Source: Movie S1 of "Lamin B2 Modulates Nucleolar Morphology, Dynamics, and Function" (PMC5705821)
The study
The authors deplete the nuclear envelope protein lamin B2 with siRNA in human DLD-1 colorectal cancer cells and test what it does to the nucleolus. One test uses actinomycin D, which inhibits RNA polymerase I.

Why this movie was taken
It is probably the control (non-targeting siRNA), for comparison with lamin B2-depleted cells in other movies. Live cells express nucleolin-GFP (green), a fusion of a nucleolar protein, and receive actinomycin D. Confocal z-stacks (about 0.34 µm steps) were taken about every 1.3 min and shown as a 3D reconstruction (Imaris) inside a gridded box. Single panel; scale bar 3 µm. The printed clock runs from 0:00:00 to about 2:03:49 (h:min:s); whether zero is the moment of drug addition is not stated. The 'Time' colour bar is a software legend.

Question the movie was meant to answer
How does the distribution of nucleolin-GFP within the nucleus behave over time in a control cell exposed to actinomycin D?

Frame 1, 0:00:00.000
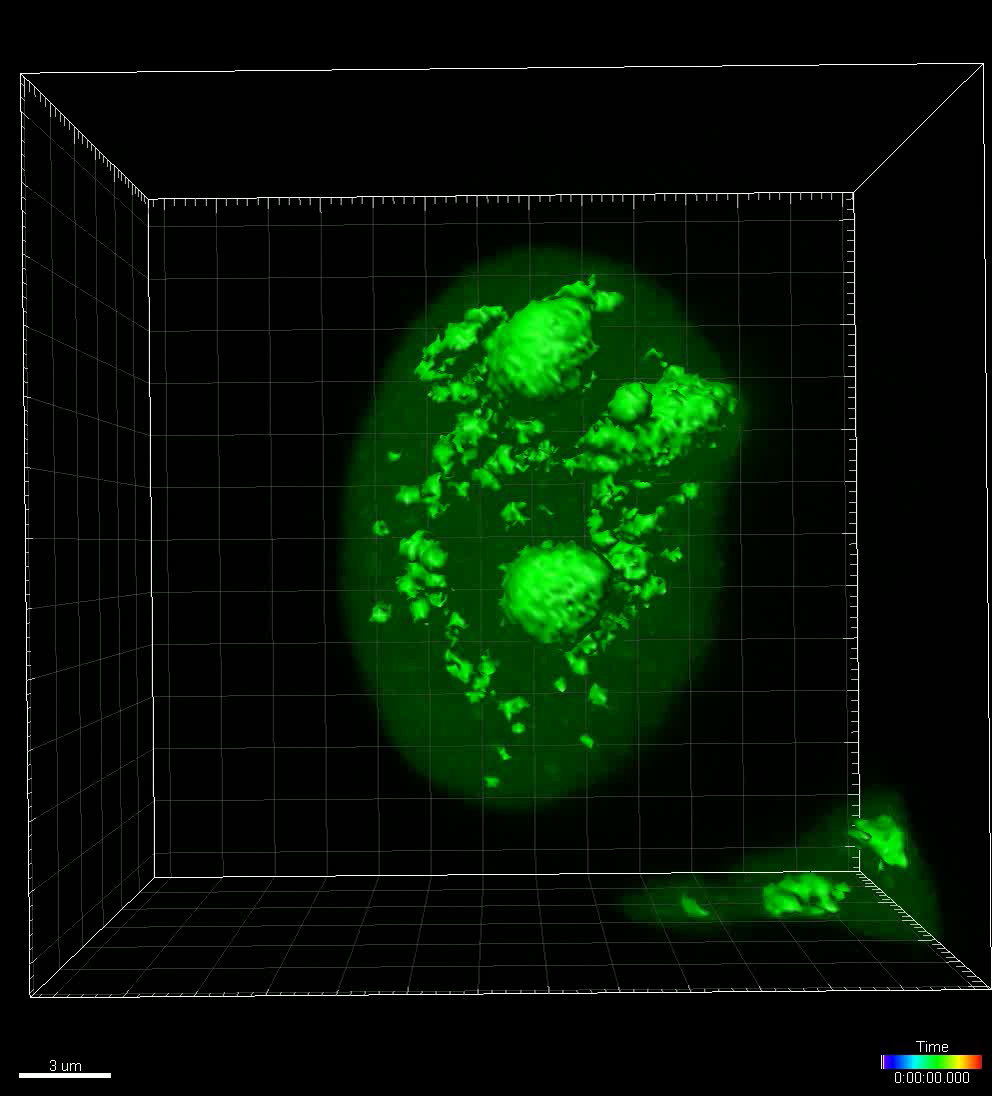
Nucleolin is an abundant RNA-binding protein that helps transcribe, fold and process ribosomal RNA. It concentrates in nucleoli, which assemble around rDNA repeats as RNA polymerase I makes pre-rRNA, and it exchanges continually with a nucleoplasmic pool. Nascent rRNA helps hold the nucleolus together. Actinomycin D intercalates into GC-rich DNA and, at low dose, preferentially blocks polymerase I; in other cells this makes nucleoli shrink, round up and segregate. In DLD-1 cells given low-dose actinomycin D for 4 h, nucleolin-GFP also forms speckles in the nucleoplasm (PMC6165600). The movie asks how a cell with its lamin B2 presumably intact redistributes nucleolin under this stress.

At clock zero, this oval nucleus, roughly 12 by 18 µm, keeps much of its nucleolin-GFP in two compact, rounded nucleoli about 3 µm across and a third, irregular mass near the nuclear edge, with a small round body against it. Dimmer nucleolin fills the nucleoplasm, and many small, ragged foci lie scattered or in loose strings between the nucleoli. Part of a neighbouring nucleus also carries irregular bodies.

The foci resemble those drug-induced speckles, so stress has probably already begun, but the time of addition is unknown. Some foci may instead be local nucleoplasmic enrichments made to look discrete by the surface-rendering threshold, so this frame serves as a starting point, not proof of an untreated state.

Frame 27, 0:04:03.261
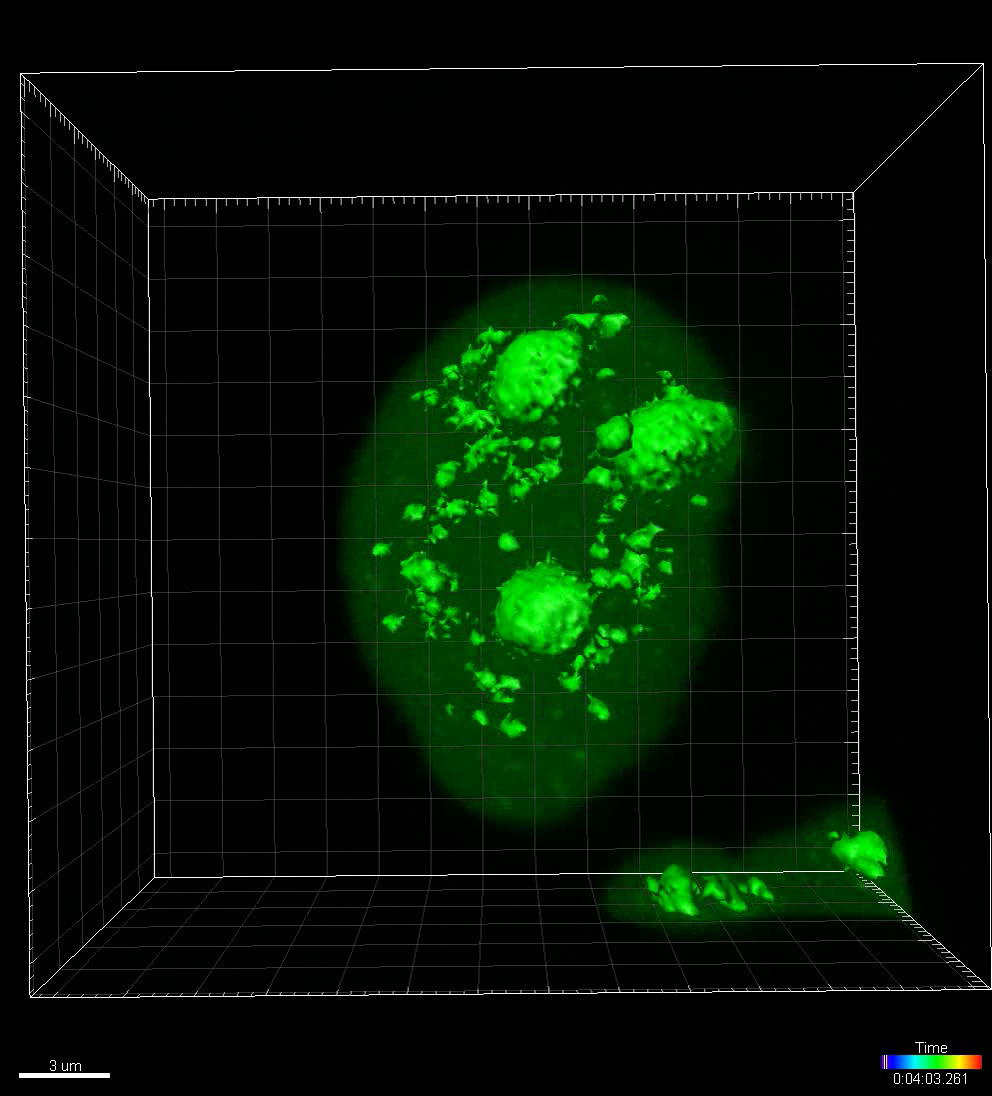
The nucleoli are becoming more compact over these four minutes. The irregular nucleolus at the nuclear edge loses its ragged fringe and becomes a smoother, fuller mass, with the small round body now at its inner end, still separated by a narrow cleft. The two rounded nucleoli look slightly smaller. Early loss of nascent pre-rRNA would fit: with less RNA holding it in an extended form, nucleolar material contracts, as in other actinomycin-treated cells.

The strings of extranucleolar nucleolin thin and break up, but into a similar number of separate foci, roughly 45, so the pool is not yet drawing into fewer bodies. Many foci keep their relative positions as the nucleus and nucleoli shift together by roughly 1 µm, so some are probably real nucleolin-rich sites rather than threshold noise. Diffuse nucleoplasmic nucleolin has not brightened, so the material thinning out of the strings cannot be traced to dispersal; nuclear rotation could alter the edge nucleolus's apparent shape.

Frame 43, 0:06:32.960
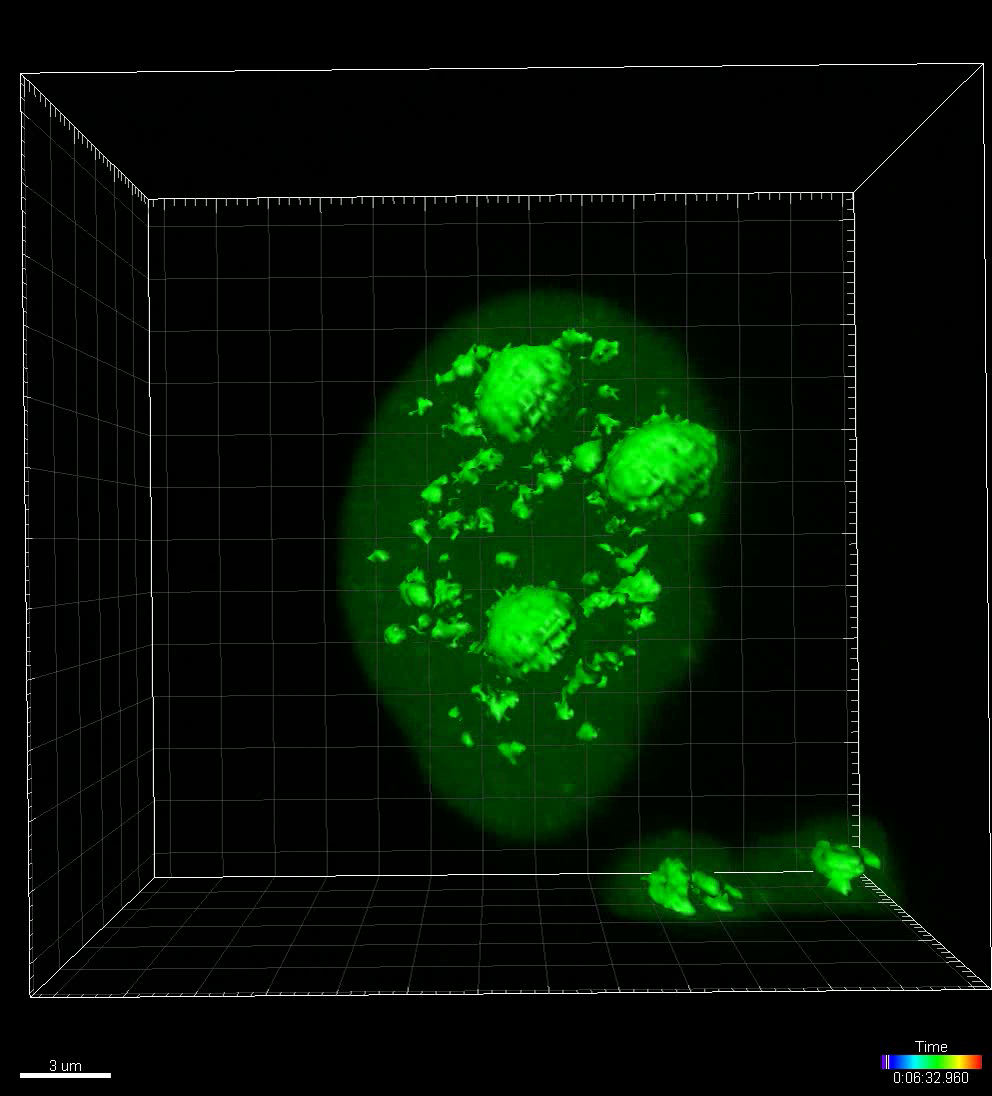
The nucleoli are continuing to compact, most clearly at the nuclear edge, where the largest one changes from a lumpy mass into a smooth oval between 3.5 and 4 µm long. Its small round companion stays separate, and the cleft between them opens slightly at the end of the interval as the nucleolus pulls in its outline. Rounding like this is expected of a liquid-like body whose surface tension is no longer opposed by active rDNA and outgoing pre-rRNA, so falling polymerase I output is a probable cause, though transcription is not measured here. The nucleolus near the opposite pole also looks slightly smaller, but by little more than the surface flickers.

The extranucleolar foci persist in the same broad arc and in similar number, changing shape individually while drifting with the nucleus, and none visibly fuses with a nucleolus. So nucleoli are rounding, but transfer of nucleolin into them is not shown. The nucleoplasmic pool has not brightened, so large-scale release is not evident yet either.

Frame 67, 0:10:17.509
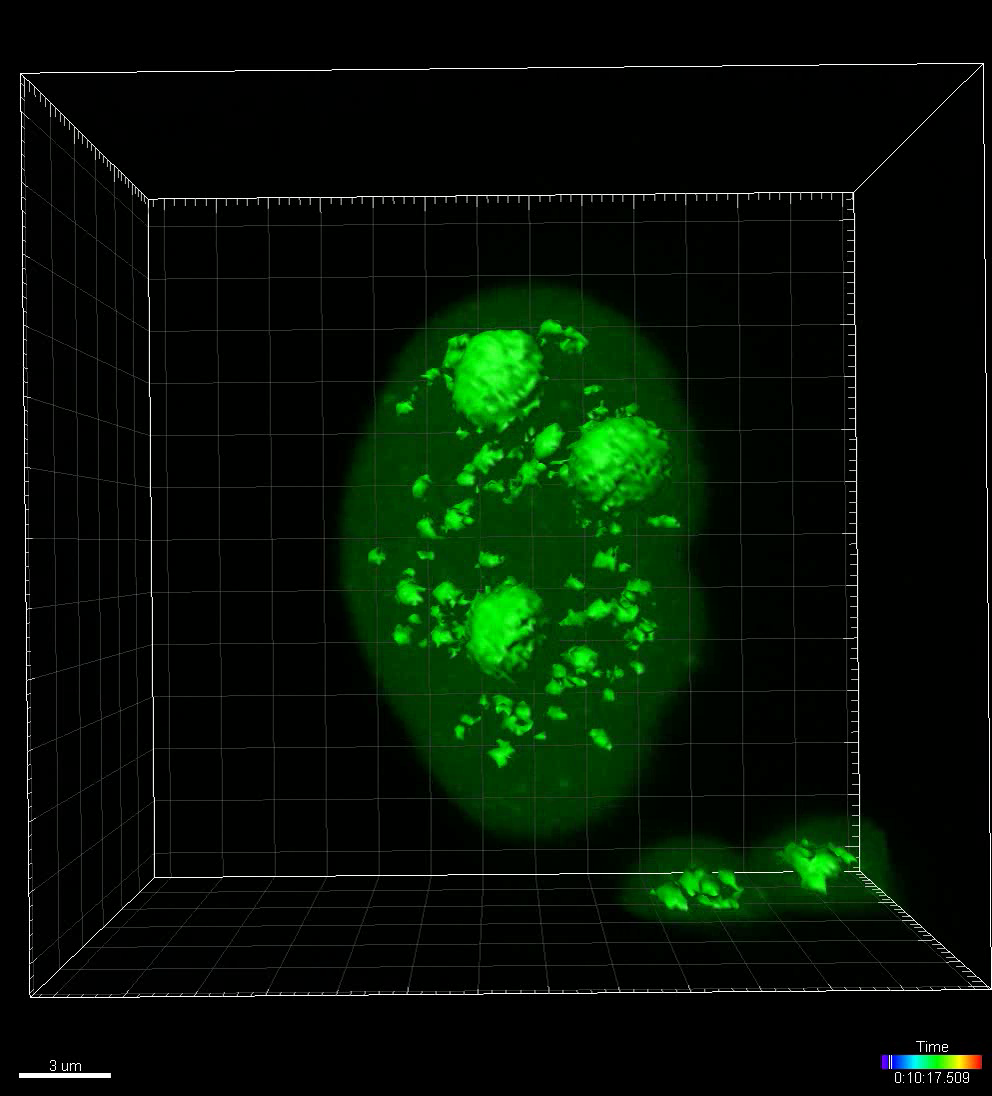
The edge nucleolus continues to relax toward a sphere, its oval outline about 3.7 µm long becoming nearly round at about 3.2 µm. The upper nucleolus becomes smoother without clearly losing size. The lower one narrows but lengthens, so its area, about 6.8 µm², hardly changes; it is probably turning rather than shrinking. Contraction after nascent pre-rRNA is lost remains a probable explanation for the edge nucleolus alone.

The nucleus is probably also turning about its long axis. All three nucleoli shift the same way by about 1 µm or more, faster at the end, while foci along the opposite margin and the nuclear outline hardly move. Rotation could foreshorten an oval nucleolus, and could explain why the edge nucleolus now lies farther inside the nuclear outline, so detachment from the envelope is not established.

The small companion travels with that nucleolus without merging. The extranucleolar foci persist but look more fragmented, and the nucleoplasm does not brighten. So nucleolin remains concentrated in nucleoli, with no evident large-scale release.

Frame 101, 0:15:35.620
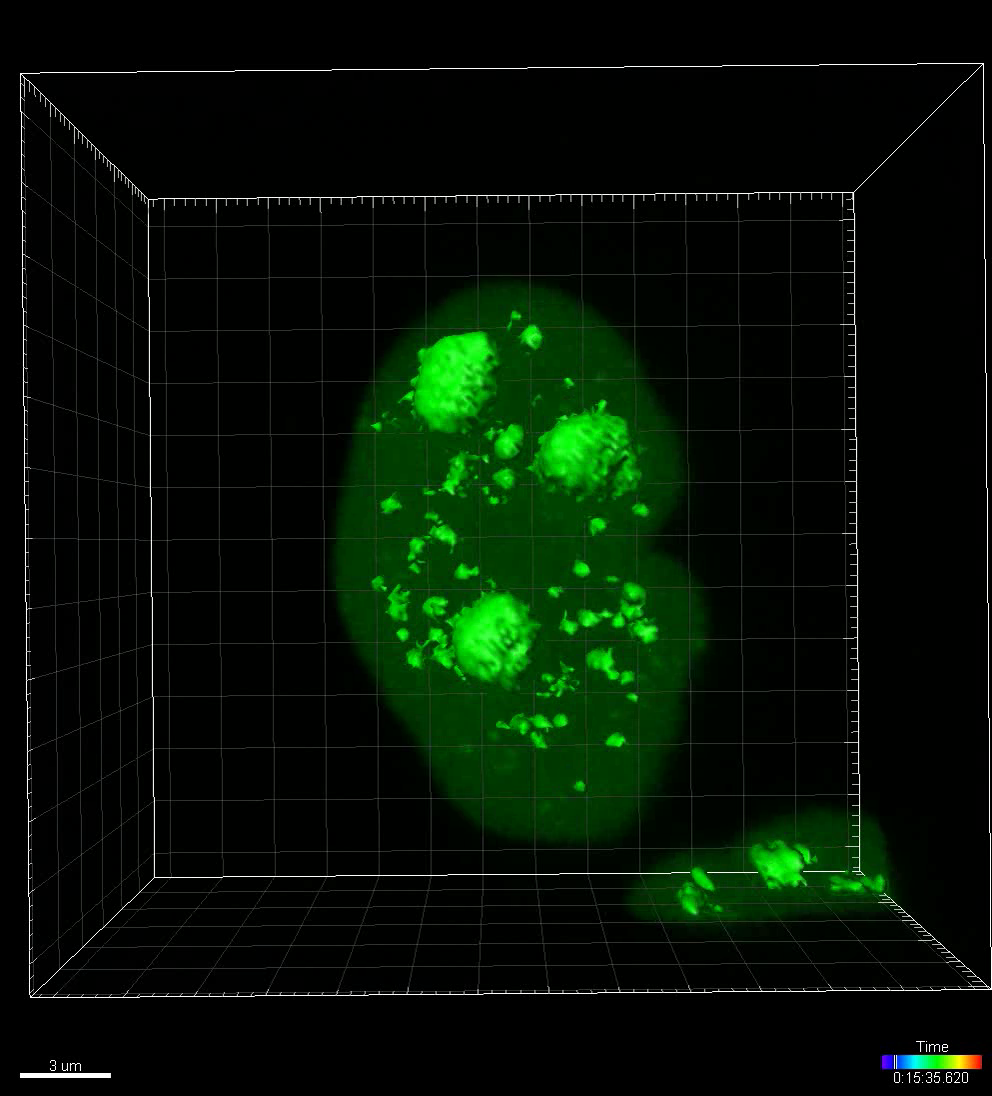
The nucleus is deforming or turning, while nucleolin remains concentrated in three nucleoli. A shallow dent about 0.5 µm deep in the nuclear margin becomes a distinct notch of about 1.4 µm, mostly late in the interval, as the half holding the two upper nucleoli swings away and carries them about 1–1.4 µm; the lower nucleolus moves much less. Cytoskeletal forces may be bending the envelope, but rotation could also bring an existing groove into profile, so this need not be a drug effect.

The upper nucleolus narrows while the lower one broadens slightly. Opposite changes fit reorientation better than uniform contraction. The edge nucleolus stays rounded, its small companion still separate.

Many extranucleolar foci become smaller, more discrete grains, and some ragged ones between the upper nucleoli disappear. Nucleolin may be leaving these sites, but bleaching below the rendering threshold is also possible: the nucleoplasm does not brighten, and no fusion with a nucleolus is evident.

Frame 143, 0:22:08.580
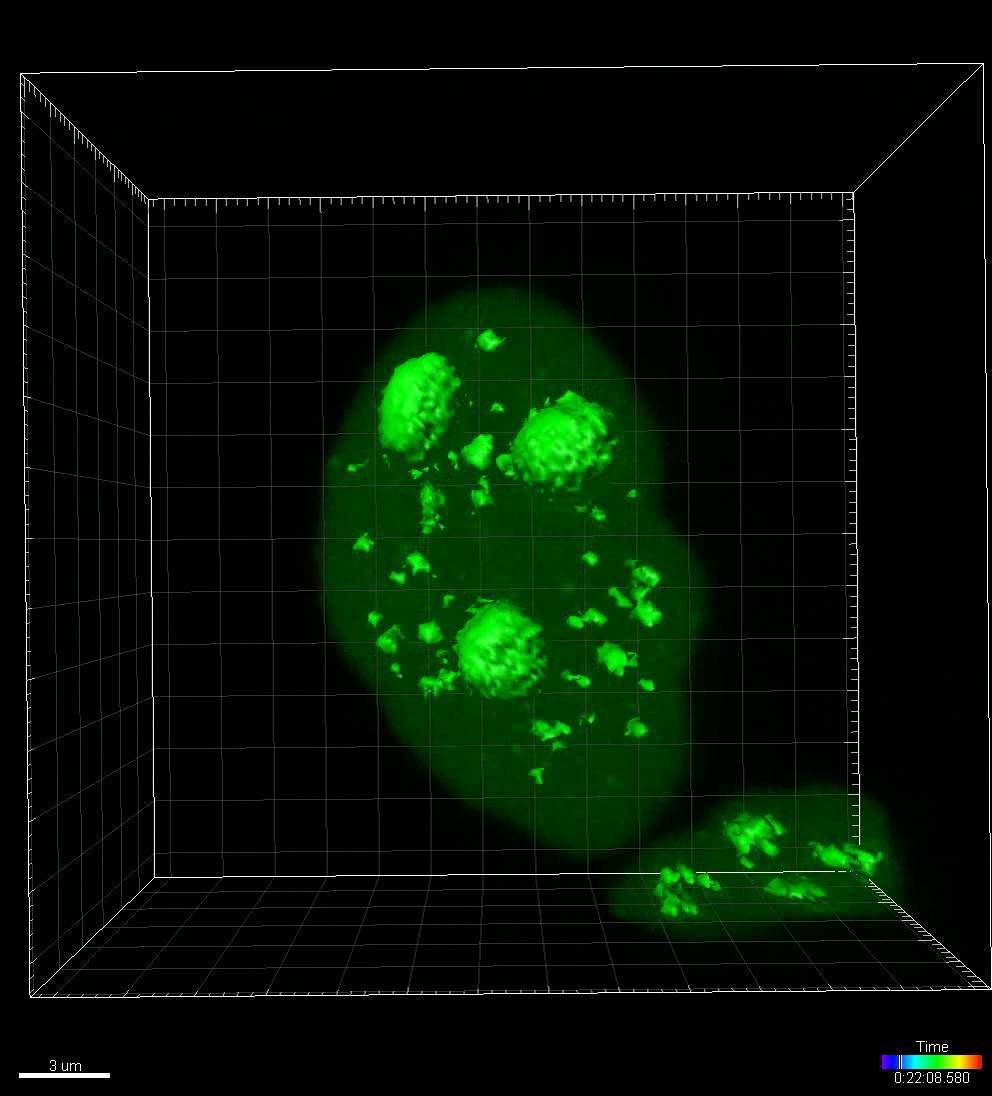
The nucleus is turning and relaxing its shape, and its nucleoli move with it while staying large. The notch opens steadily, from about 1.4 to 0.7 µm deep, into a shallow undulation, so it was a reversible bend or a groove turned out of profile. Nucleoli and foci move coherently, down on one flank and up on the other, as expected if the whole nucleus rotates with nucleolin bodies held in a common chromatin environment. Cytoskeletal forces are a likely driver.

The upper nucleolus becomes a smoother, narrower ellipse as it nears the nuclear margin, while the lower one keeps its size, so uniform shrinkage is still not shown. The edge nucleolus loses a ragged patch on its outer side, whose face then fills in; absorption and loss of signal cannot be separated. Its companion remains distinct.

Small extranucleolar foci become sparser without nucleoplasmic brightening. The neighbouring nucleus shows more irregular bodies late on as its visible area grows by nearly half, probably because more of it enters the imaged volume.

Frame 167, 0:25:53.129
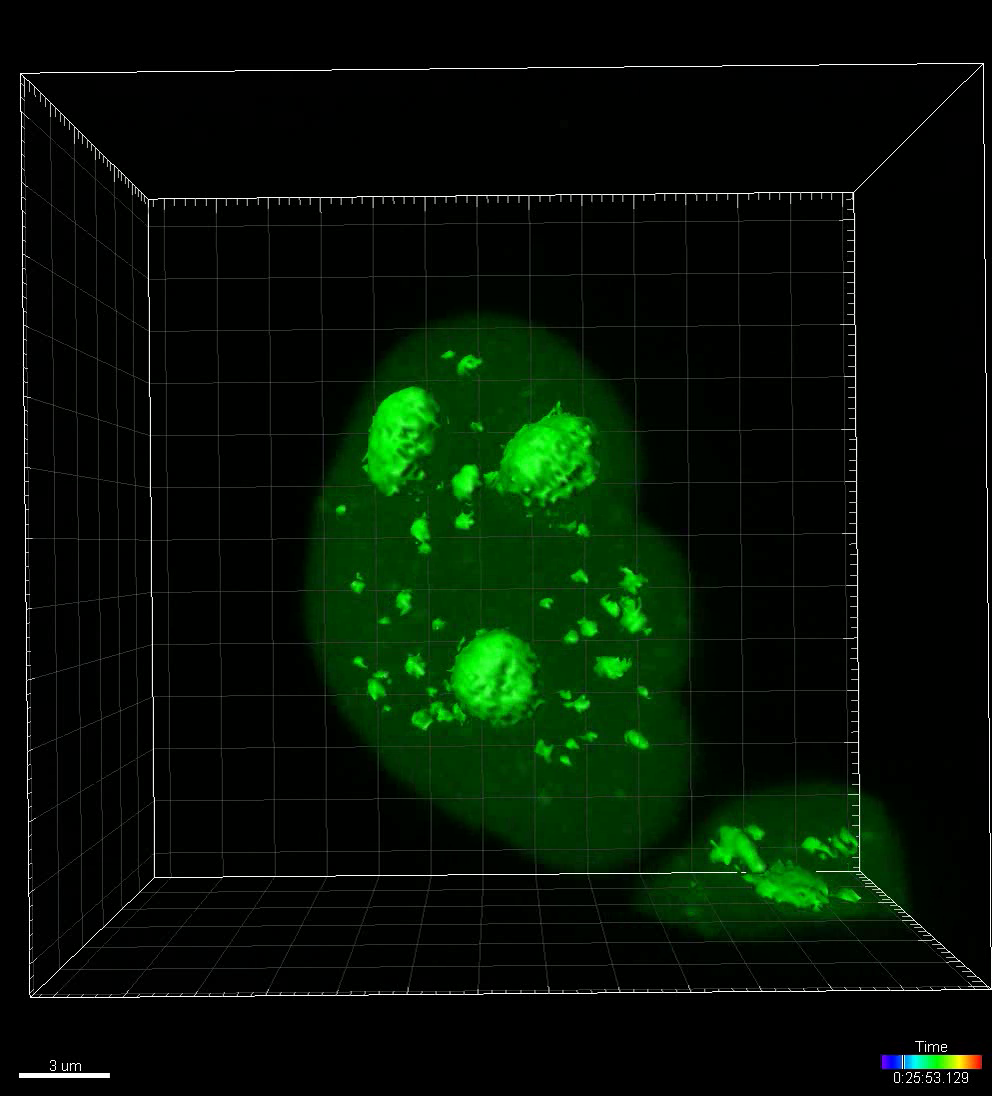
The nucleus is sliding and turning past a shallow bend in its own margin, and its nucleoli ride along with little loss of bulk. The notch deepens only slightly, from about 0.7 to 0.9 µm, and it shifts along the margin toward the edge nucleolus by about 0.7 µm. In the dish it stays almost still while the nucleus moves about 0.8 µm past it. A bend that travels along the envelope is probably imposed from outside, by the cytoskeleton or a neighbouring cell, rather than a fixed fold. The top pole retreats about 0.9 µm and the nucleolus beside the opposite flank moves about 1.3 µm the same way, so most of the displacement is whole-nucleus drift with some rotation.

The upper nucleolus narrows further beside the envelope, perhaps as it turns more edge-on; the lower one becomes rounder and smoother, but shrinks little. A tiny grain beside the edge nucleolus becomes a pointed tip continuous with it; this could be contact, but the surface threshold could equally bridge a narrow gap. The larger companion stays separate. A ragged string of foci condenses into compact grains, with no nucleoplasmic brightening. The neighbouring nucleus loses one body as another enlarges, probably through movement within the imaged volume.

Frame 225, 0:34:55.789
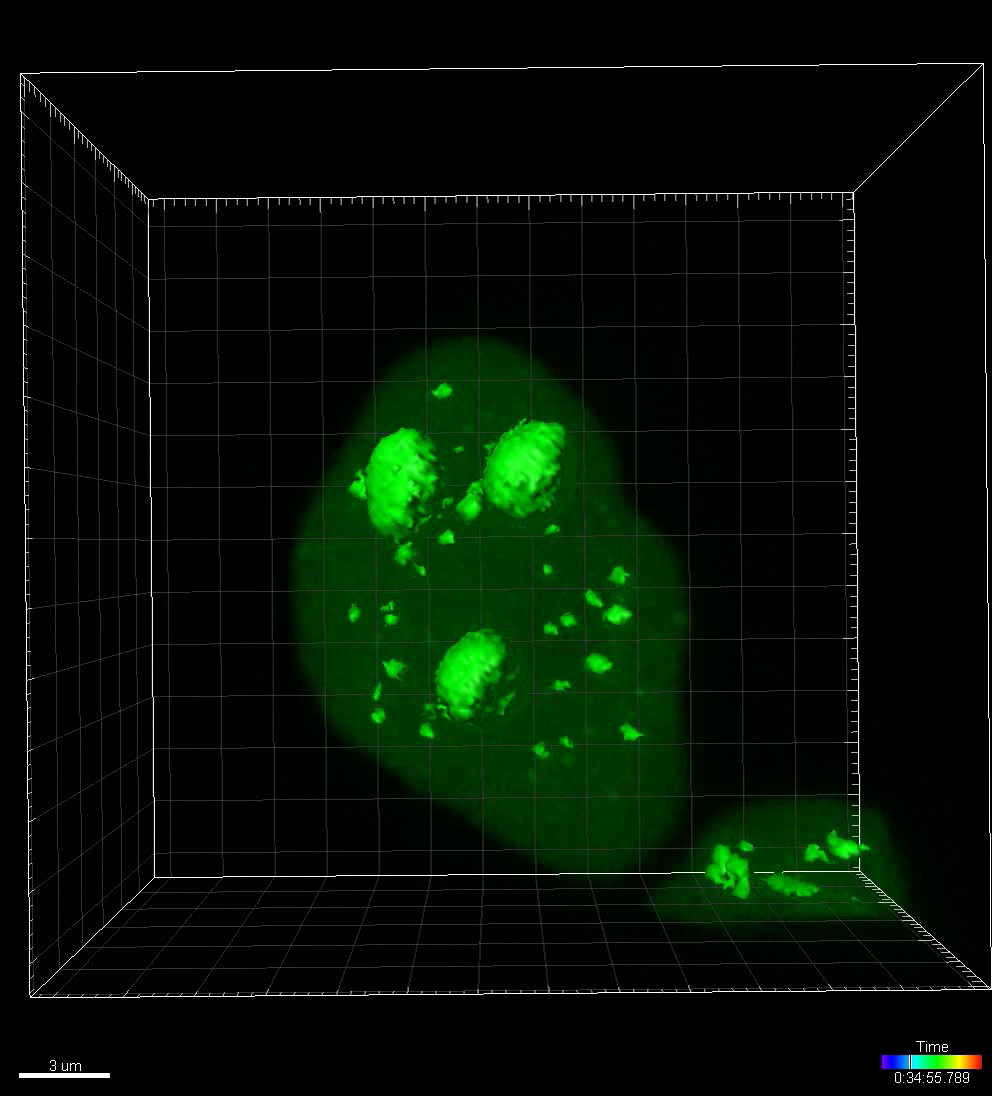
The lower nucleolus is losing its symmetry. One flank pits, then frays, and by the end of the interval a smooth oval sits beside thin remnants, its bright surface reduced from about 7 to 4.6 µm², whereas the opposite flank stays smooth. Local dispersal of nucleolin from that side would fit. So would early internal segregation, which actinomycin D causes in other cells, where nucleolar components separate into a core and caps. Without other nucleolar markers I cannot choose, and turning or dimming below the rendering threshold could also erode one face.

The upper nucleoli stay bulky. The one near the envelope gains a small knob on its outer side that persists, and the edge nucleolus becomes a smoother, oblique oval. Its pointed tip is gone; the companion now lies very close but is not clearly merged.

The nucleus shortens by about 0.8 µm as its upper pole draws in, and its notch becomes shallower, so rotation and bending continue. Extranucleolar foci become fewer and more compact, their bright area falling by nearly half, while diffuse nucleoplasmic nucleolin dims by only about 4%. Uniform bleaching is therefore an unlikely sole cause, and nucleolin is probably leaving many of these sites; where it goes is not shown.

